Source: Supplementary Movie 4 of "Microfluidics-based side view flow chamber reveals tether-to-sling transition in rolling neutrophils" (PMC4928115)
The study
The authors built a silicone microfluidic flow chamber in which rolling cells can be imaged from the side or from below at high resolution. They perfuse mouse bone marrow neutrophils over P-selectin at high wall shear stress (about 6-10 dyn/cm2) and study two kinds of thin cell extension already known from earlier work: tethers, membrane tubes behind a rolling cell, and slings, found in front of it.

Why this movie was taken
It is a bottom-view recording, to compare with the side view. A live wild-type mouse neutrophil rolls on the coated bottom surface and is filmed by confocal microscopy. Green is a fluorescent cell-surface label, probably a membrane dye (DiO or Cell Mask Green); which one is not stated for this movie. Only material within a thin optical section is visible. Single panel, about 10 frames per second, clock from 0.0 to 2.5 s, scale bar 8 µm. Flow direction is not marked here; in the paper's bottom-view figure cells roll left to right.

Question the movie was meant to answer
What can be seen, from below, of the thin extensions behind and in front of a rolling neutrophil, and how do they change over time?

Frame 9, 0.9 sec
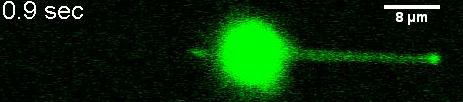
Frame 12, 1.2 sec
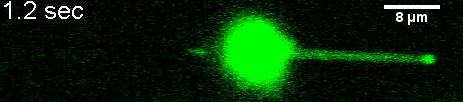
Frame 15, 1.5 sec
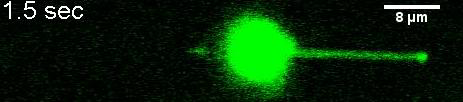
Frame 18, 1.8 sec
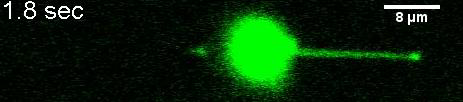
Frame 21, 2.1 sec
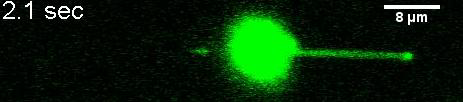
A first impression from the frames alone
Sling shortens against the presumed flow at a rate that hardly depends on its length. Seen: the tip holds roughly still in frames 5-8, then slides toward the cell in similar steps almost to the end, while the cell barely advances and the sling loses about a third of its length. Established: tether membrane can retract under membrane tension, and drag on a tube in flow grows with its length. Inference: if distributed drag were the main brake, retraction should speed up as the sling shortens. The steady rate suggests a limit at the base, such as lipid flow past cortical anchors, or a driving force that falls in parallel. Slings are usually discussed as structures a cell rolls over, so one being taken back is worth following.

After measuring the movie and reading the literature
One free membrane sling is reeled in upstream
In one neutrophil, a broken tether streaming in front of the cell as a sling shortened against the flow at about 3.7 micrometres per second, while neither of two other free slings in the same paper clearly shortened, and one grew longer.

A broken neutrophil tether can swing forward and stream ahead of the cell as a sling. In this movie one sling is taken back against the flow. Of three free slings I could follow in the paper, only this one shortens. The cause is untested: height, local flow, tube tension and cell rotation were not measured.

The first reader's sighting holds. Supplementary Fig. 3 marks flow left to right, so the retreat is upstream. Length falls from 23.2 to 15.3 µm between frames 5 and 24. Stage drift is excluded by the rear stub, and tilt would carry the tip over 10 µm out of plane while bead and shaft get sharper. Winding is unlikely because the neck stands still, although a slipping spin cannot be seen in the saturated body.

The statement about rate needs rewording. Tip speed rises from 2.4 to about 3.4 µm/s because the neck first moves forward. Shortening itself begins by frame 5 and runs at 4.0, 3.8, 3.6 and then 2.6 µm/s; a line fits frames 9-23 at 3.7-3.8 µm/s. Over the full run mild slowing fits better. It never speeds up. Length changes only 1.5-fold, and the last two frames are dimmer, so constant and slowing rates cannot be told apart firmly.

Why is inferred. The tube's own drag is about 0.1 pN, so it is not the brake; the load is fluid streaming past. A published neutrophil tether law gives 4.0 µm/s recoil at zero load, which suggests membrane flow at the neck. But the same law with free-stream pull predicts slower, accelerating retraction, and it fits worse in 8 of 8 comparisons. Neck control needs an almost unloaded tube; a falling driving force is at least as likely. Brightness does not prove membrane uptake, because shaft, bead and rear stub all dim.

The other two slings count against generality. In Movie 3 a sling about 4 µm above the wall lengthens by 2.7 µm/s, from 21.4 to 24.1 µm, and nearly stops once landed. In Fig. 3B one about 2.6 µm up stays near 19-20 µm, by eye. Height may decide the direction, but with one sling per state this is only a hypothesis.

The paper shows the shorter sling without comment and measures slings only in their first frame. The nearest paper opened, PMC8230032, already says long tethers retract given time. What remains new is one measured retraction curve. Side-view repeats relating length change to height at several shear stresses would test the cause.

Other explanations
1. Driving force and flow pull change together as the sling sinks or relaxes (rate falls with length, n near 0.5-1.3): about 45% as the reason for the rate profile; fits late slowing; height unmeasured.
2. Tilt at constant length: would need about 43 degrees, the tip over 10 µm out of plane; bead and shaft get sharper. Under 5%.
3. Winding round a turning cell: the neck holds still and the cell advances about 0.5 µm in frames 13-24 while the tip retreats 3.8 µm; rolling without slip cannot give this. A slipping spin is untested because the cell is saturated. About 8%.
4. Stage drift or loss of the tip from the section: stub and moving bead argue against. Dimming and a shrinking cell outline (3284 to 3001 px) show some focus change, which may bias frames 23-24. Under 3% for the whole effect.
5. Tip dragging on P-selectin: contact untested; no clear stops. About 5%.

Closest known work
Nearest: PMC8230032 (Biomechanics of Neutrophil Tethers, 2021; passages opened). It says detached tethers 'do not retract quickly' but give rise to slings, and 'even long tethers retract given sufficient time', citing a 2021 J Exp Med paper that I could not open (guessed id). Same: retraction of long neutrophil tubes. Left as new: one measured length-time curve of a free sling retracting upstream; I found no such curve in the passages read.
PMC4928115 (source, opened): same sling shown, not measured over time.
PMC10032539 (T. cruzi nanotubules, passages opened): anchored tubes lengthen above a threshold shear, reversibly. Same principle; other organism, anchored.
PMC3656870, PMC9355349 (abstract openings only): background.

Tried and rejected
Stage drift; repeated frames; tilt; single threshold (four definitions); fixed-height free-stream pull with published parameters (worse in 8 of 8 fits). Intensity as proof of membrane uptake was dropped: all structures dim. Tip speed alone was dropped because the neck moves. The first Movie 3 tracker stuck at 452 px and was replaced (thresholds agree within 2 px in frames 17-28); its rear-end reference failed and is not used, so the landed-tip position lacks an automatic drift check. Two guessed papers unavailable.

